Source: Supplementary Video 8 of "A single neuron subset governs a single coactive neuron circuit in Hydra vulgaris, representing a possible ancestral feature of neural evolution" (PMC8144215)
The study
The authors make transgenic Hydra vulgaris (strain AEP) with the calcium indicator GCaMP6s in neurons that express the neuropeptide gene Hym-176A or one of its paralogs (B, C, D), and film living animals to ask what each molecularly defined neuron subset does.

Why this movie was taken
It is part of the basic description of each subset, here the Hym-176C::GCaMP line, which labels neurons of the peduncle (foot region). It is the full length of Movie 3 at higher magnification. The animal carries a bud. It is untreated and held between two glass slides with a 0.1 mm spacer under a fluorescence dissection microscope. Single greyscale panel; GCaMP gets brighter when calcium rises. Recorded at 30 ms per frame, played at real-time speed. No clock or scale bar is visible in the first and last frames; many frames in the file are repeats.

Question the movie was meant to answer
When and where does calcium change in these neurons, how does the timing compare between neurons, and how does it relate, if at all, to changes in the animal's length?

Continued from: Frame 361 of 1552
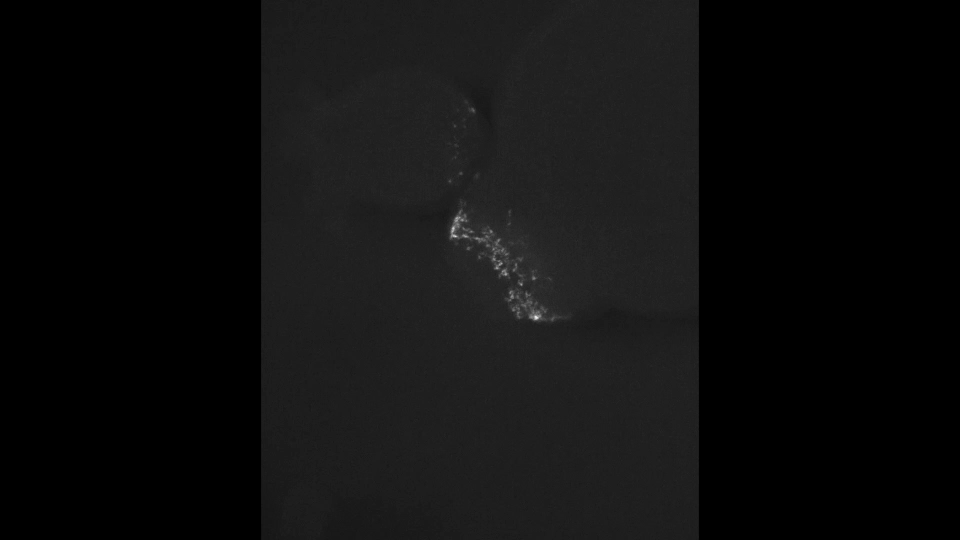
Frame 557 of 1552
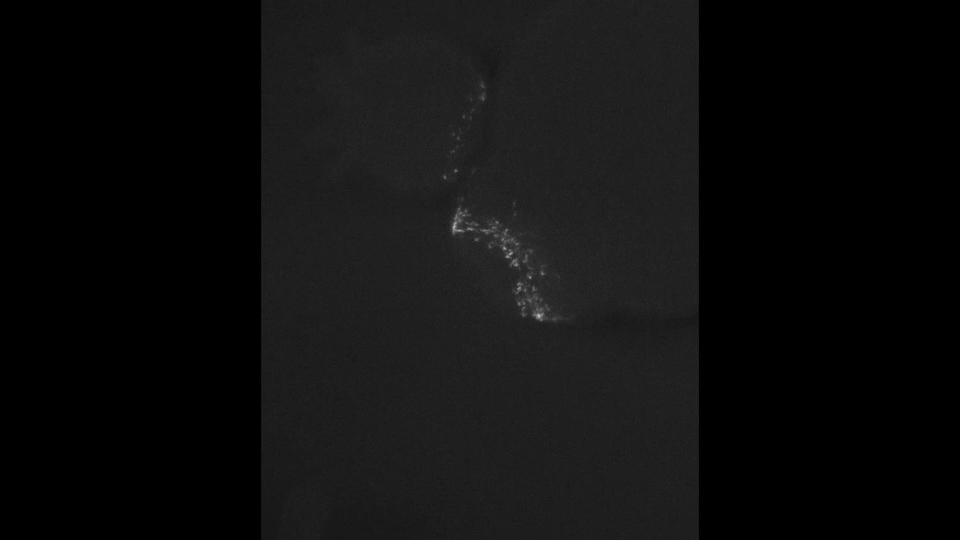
The parent's Hym-176C neurons fire three more times, the sixth to eighth events, and the animal stays contracted. Each time the whole ring brightens together, loses roughly a fifth to a quarter of its signal, and is lit again before it can fade further. The gaps are 1.3 seconds, the shortest so far, and then 1.7 and 1.9 seconds, so the train has reached its fastest and begun to slow. Calcium is therefore kept high by repeated firing rather than by slow decay alone.

The bud's basal cells, the lengthwise process and the bud-facing side of the ring still creep headward early on, with a faint quickening after each firing, then come to rest. Late in the interval a very slight drift back begins. Repeated firing now mostly holds the shortened posture instead of deepening it, probably because ectodermal tension is balanced by fluid pressure and the slides' restraint.

The bud's neurons also fire three times, about 0.9 seconds before, 0.4 seconds before and just after the parent's sixth, seventh and eighth events. These shifting offsets show a second rhythm running alongside the parent's.

The ring's middle shifts headward and across while its far edge barely moves, making the arc more curved; the stalk may be rolling slightly. The bud's patch turns and lengthens, as expected if its base is widening.

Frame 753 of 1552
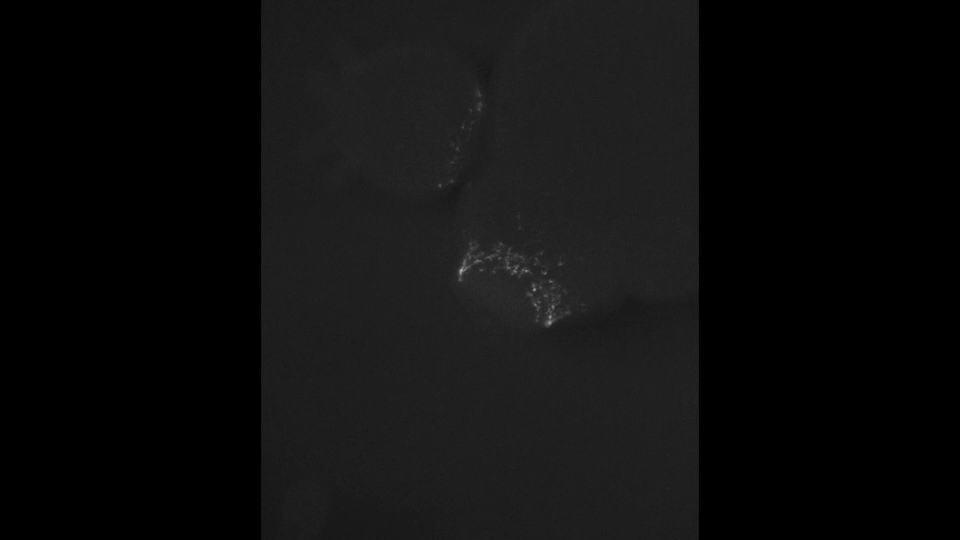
The peduncle has begun to re-extend although the parent's Hym-176C neurons are still firing, now more slowly. The whole ring brightens twice, the ninth and tenth events, with gaps lengthened to about 2.3 and 2.5 seconds. Calcium falls further between them than before, and ends lower all round.

The side of the ring facing the bud moves footward and a clear gap opens between it and the bud's base. Each firing checks this: the footward drift slows just after the ring lights and the ring shifts sideways, before lengthening resumes, more clearly after the ninth than after the tenth. Firing thus still pulls against lengthening, but at this slower rate it no longer holds the animal short. Between pulses ectodermal muscle is probably relaxing while fluid pressure, tissue elasticity or endodermal circular muscle stretches the stalk.

The opposite side moves little footward, so the ring's tilt lessens: the side that closed most during contraction is now lengthening most. The lengthwise process moves footward less than the bud-facing side, and the bud's basal cells hardly at all, so the tissue between them is stretching. The rounded tissue beyond the ring, probably the basal disc, protrudes more clearly.

The bud's cells fire twice as well, about 0.3 and 0.6 seconds behind the parent's, a lag that is growing.

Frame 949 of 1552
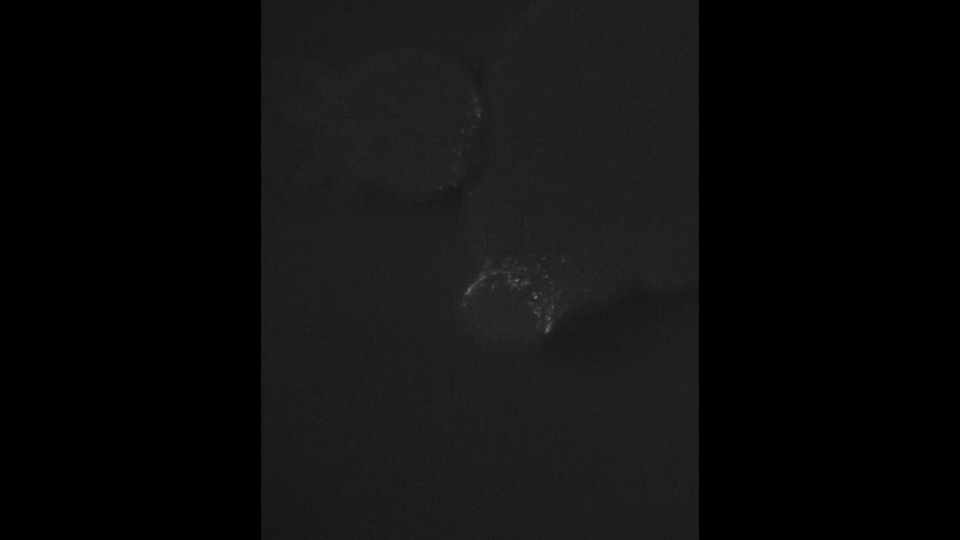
The parent's Hym-176C neurons fire an eleventh time, now about 3.6 seconds after the tenth, and the peduncle goes on lengthening, though more slowly. After a further fade, the whole ring brightens together early in the interval, and the lengthwise process and the cell near the bud's base reappear. No front is resolved. The bud's cells do not brighten then, which argues against an illumination change.

The bud fires by itself about 1.5 seconds later: its basal cells brighten together from a faded state while the parent's ring is already dimming. The lag has grown again from the earlier fractions of a second, so bud and parent are drifting apart, as two separate pacemakers would.

The bud-facing side of the ring keeps moving footward, at about two-thirds of its previous speed after the parent's firing, and the ring shifts a little sideways, with no jump headward. An isolated pulse therefore slows re-extension but does not reverse it. The bud's firing brings no such headward pull on the parent.

Calcium then declines in both, ending below its level at the start of the interval. The opposite side of the ring moves little, so the tilt keeps lessening. The stalk narrows slightly and the basal disc looks rounder, fitting relaxed ectodermal muscle, with elastic recoil or endodermal circular muscle lengthening the tube.

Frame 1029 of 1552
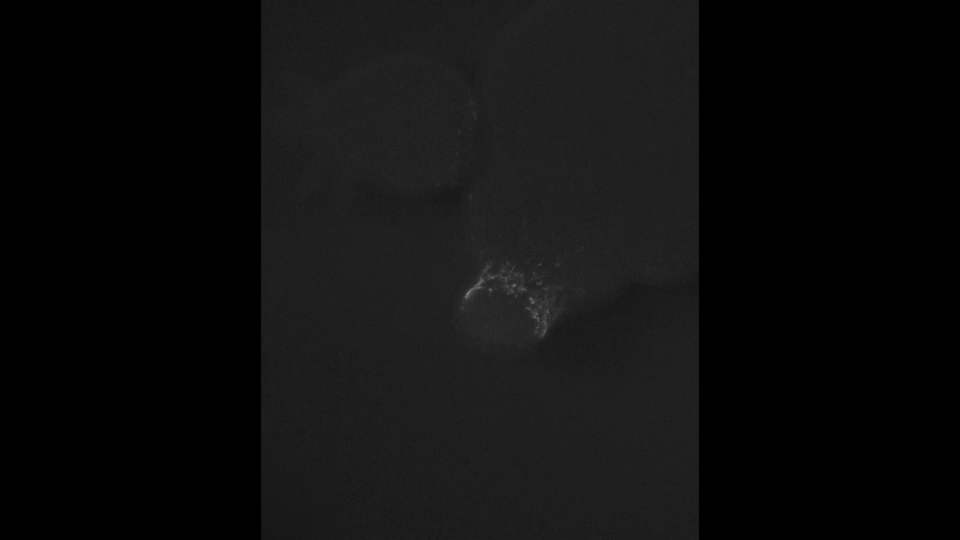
The parent's Hym-176C neurons fire a twelfth time, at the very end of an otherwise quiet interval and nearly 7 seconds after the eleventh, the longest gap yet. The ring first dims slightly as calcium keeps falling from the previous event, then brightens along its whole visible arc within the last sampled step, ending above its level at the start of the interval. Fine processes between the cells and up into the column become visible, and the cell near the bud's base reappears. No front is resolved, so the network still behaves as a rapidly coupled unit even as its rhythm winds down.

The bud's cells keep fading from their own last firing and do not join, another sign that bud and parent can fire independently.

Lengthening has slowed before this firing: the bud-facing side of the ring creeps only a little footward, while the opposite side drifts footward and inward, narrowing the ring. No headward jump accompanies the firing so far, but the calcium rise is too recent to show whether ectodermal shortening will follow.

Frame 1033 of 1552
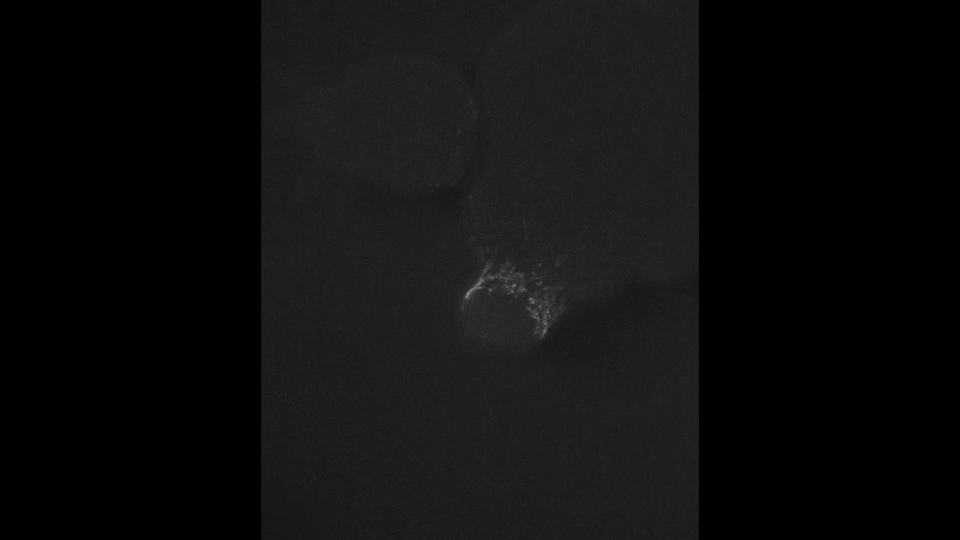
The twelfth firing event is still building in the parent's Hym-176C neurons, while the peduncle has not visibly moved. Over these roughly 0.1 seconds, the ring keeps brightening along its whole visible arc, by similar fractions on both sides and in the middle. The weaker elements come into view as well: fine processes on the side away from the bud, the lengthwise process, and cells along the column edge toward the bud's base. Recruitment could be reaching headward, but these cells were already faintly lit, so it is more likely that GCaMP6s, which takes time to brighten after a spike, is lifting dim cells into view. A second spike soon after the first is also possible.

Both ends of the ring and the cell near the bud's base keep their positions. Calcium therefore rises before any visible shortening here. This leaves time for slow ectodermal muscle to respond, but does not show that it will.

The bud's cells remain faint, with no clear rise.

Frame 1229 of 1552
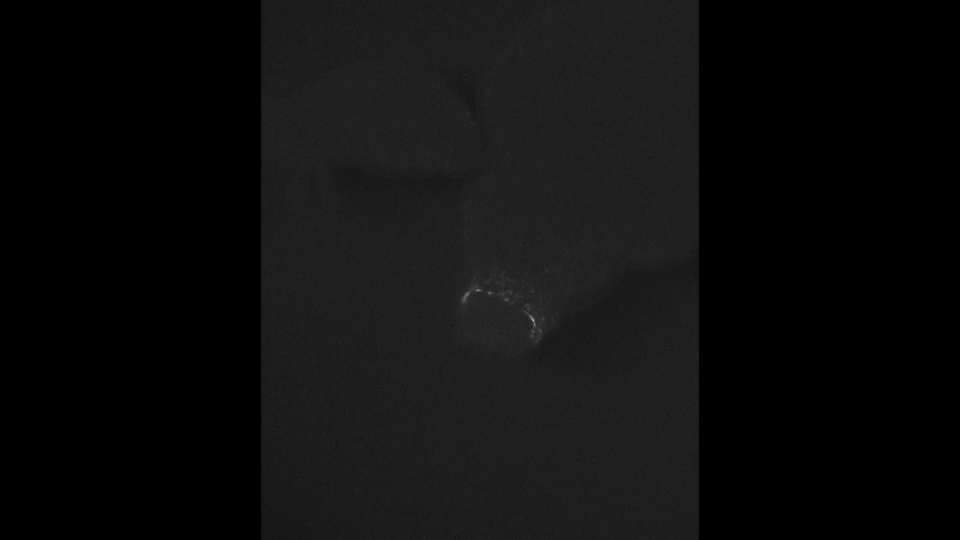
The twelfth firing event brings lengthening of the peduncle almost to a halt without a visible contraction. Calcium in the parent's Hym-176C neurons stays high briefly, then falls for the rest of the interval; the lengthwise process and the cell near the bud's base disappear first, followed by much of the upper ring. No headward jump occurs. Instead the footward drift of the ring drops to about half for the next second or so, and the bud-facing side stays in place, if anything edging headward by a barely measurable amount, for about 2 to 3 seconds before drifting footward again. A single isolated firing thus seems enough to oppose re-extension briefly but too weak to shorten this relaxing animal.

A thin arc along the ring's basal margin stays bright and sharpens late, especially away from the bud. This is not a new network-wide firing: it could be locally sustained calcium, or cells stacking edge-on as the tissue turns.

The bud narrows and lengthens as its neurons fade, and the column's far side draws inward. Both fit ectodermal relaxation with elastic recoil or endodermal circular muscle lengthening the tubes.

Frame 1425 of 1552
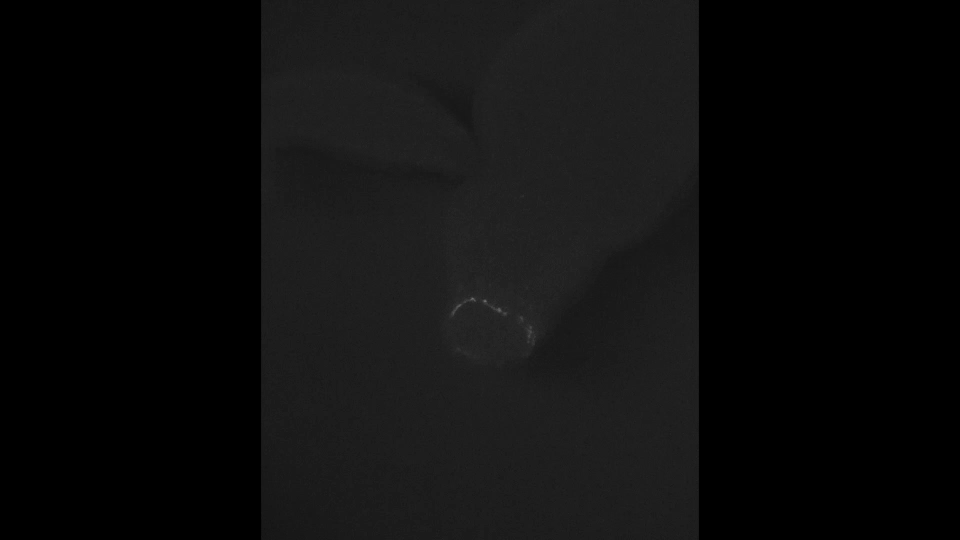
The peduncle resumes lengthening while calcium in the parent's Hym-176C neurons drains away, with no thirteenth firing event. The bud-facing side of the ring moves steadily footward, widening its gap from the bud's base, while the opposite side drifts mostly inward. The tilt therefore lessens again.

The column's far side draws strongly inward and the bud becomes slimmer and more outstretched, most clearly in the second half. Parent and bud thus lengthen and narrow together. Relaxed ectodermal muscle, with elastic recoil or endodermal circular muscle narrowing the tubes, is the likely cause; this reporter cannot separate these.

The scattered cells above the ring fade first, leaving a thin beaded line around the basal disc. Its brightest stretch, away from the bud, breaks into dimmer points, so local sustained firing now looks less likely than slow decay in densely packed or strongly labelled cells. A faint speckled arc appears on the disc's opposite margin late on, probably because the foot is turning and exposing more of the ring.

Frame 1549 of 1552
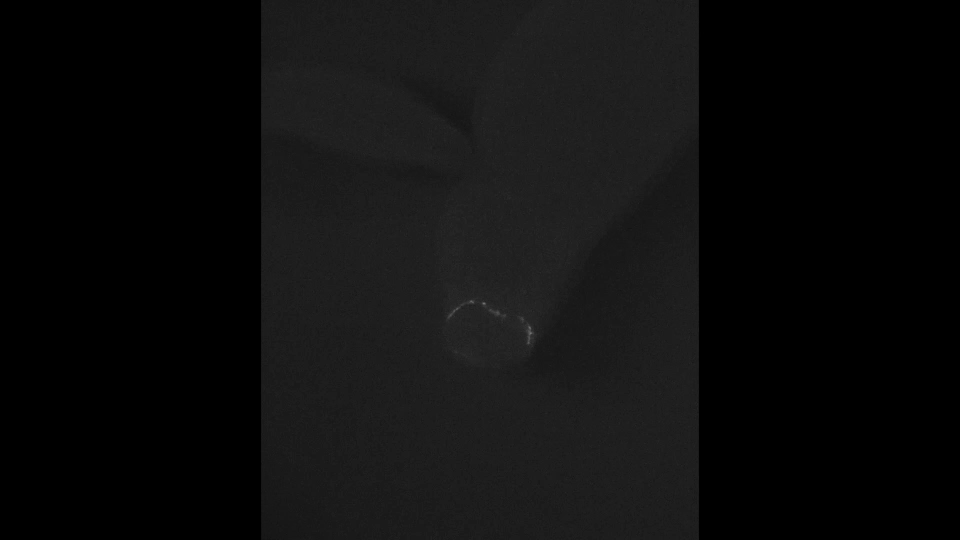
The column goes on lengthening and thinning while the parent's Hym-176C neurons stay without a thirteenth synchronous firing. The column's far side draws inward steadily until its bulge has flattened into a nearly straight, tapering edge. The bud swings slightly headward, and its base rises while the ring's bud-facing side creeps footward, so the stalk between them stretches slowly. The rest of the ring hardly moves. Relaxed ectodermal muscle, with elastic recoil or endodermal circular muscle, still explains this best.

Calcium drains from most of the beaded line, and the speck near the bud's base fades from view. The cluster away from the bud becomes brighter and sharper early on, then eases. Since the ring as a whole does not follow, cells lining up edge-on is more likely than firing.

Over the movie, the ring fires as one unit in a train of twelve pulses that first quickens and then slows. The early pulses drive the animal short, the closely spaced middle ones accompany its staying short, and the last, widely spaced ones only slow its return. The effect of a firing on length therefore depends on the rate of firing, the animal's state, or both.

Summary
The Hym-176C neurons ring the peduncle and fire as one network, in a train of twelve pulses during one cycle of contraction and re-extension. Times assume about 30 ms per file frame, so they are approximate.

The animal starts extended and still slowly lengthening, its neurons nearly dark. The parent's ring fires at about 2, 5, 7.4, 9, 10.7, 12, 13.6, 15.5, 18, 20, 24 and 31 s. Intervals shorten from 3 s to 1.3 s and then stretch to nearly 7 s, and calcium does not return to its starting level between pulses. The first firing turns slow lengthening into shortening. The peduncle shortens and bends toward the bud, the body column draws the lower animal headward, and movement has nearly stopped by about 14 s. The posture is held until about 16.5 s, while firing continues. Re-extension starts as the intervals pass about 2 s and is most complete after the twelfth and last firing. At about 46 s the animal is slimmer, but its stalk remains shorter than at the start. The bud's neurons fire nine times on their own schedule.

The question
The movie answers most of it. When and where: calcium rises around the whole ring within about 0.1–0.2 s at each of twelve events (onsets near frames 70, 172, 247, 298, 355, 397, 454, 517, 595, 679, 799 and 1030). Parent neurons are synchronous at this resolution, although faster sequences could be missed. Relation to length: the first three firings are each followed at once by faster shortening. The fourth to eighth add small, shrinking headward steps and then accompany a held posture. From the ninth on, firing slows re-extension, and the twelfth nearly halts it for 2–3 s without visible contraction. These late effects are small, though larger than the drift's usual variation for the eleventh and twelfth. Firing is thus linked to shortening throughout, but how much it shortens the animal varies. Whether it is necessary or causal cannot be judged from one untreated animal.

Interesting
1. The animal stays short while firing is frequent and lengthens as firing slows, so muscle may sum pulses. This fits a contraction burst; in other work Hym-176C neurons belong to the contraction-burst circuit [PMC11452936]. I am confident of the rhythm, less so of summation, because the animal also had less left to shorten as the train went on. Optogenetic stimulation at set intervals, with ablation of the labelled neurons, would test it.

2. The bud fires at about 0.8, 5.3, 8.5, 11, 13, 15.6, 18, 21 and 25.5 s. It leads the parent, lags it, misses several of its events, including the last, and ends up 1.5 s behind. Its intervals also shorten and then lengthen. I am fairly confident it has its own pacemaker; weak coupling is possible, since the two trains overlap. Neurons carrying innexin-2 gap junctions, thought to pace contraction, are present in the peduncle of late buds but not early ones [PMC3882753], so recording bud stages through detachment, or cutting the attachment, would test when independence begins.

3. Much of the headward pull comes from the unlabelled column, while the peduncle's bud-facing side closes and re-extends most. Column neurons probably fire with the peduncle: in the authors' line that labels both Hym-176B and Hym-176C neurons (Supplementary Video 10), foot and column brighten together as far as I can resolve. The asymmetry is clear; its cause is a guess, since the bud and slides could steer it. Dual imaging of neuronal and epithelial calcium in budless animals would test this.

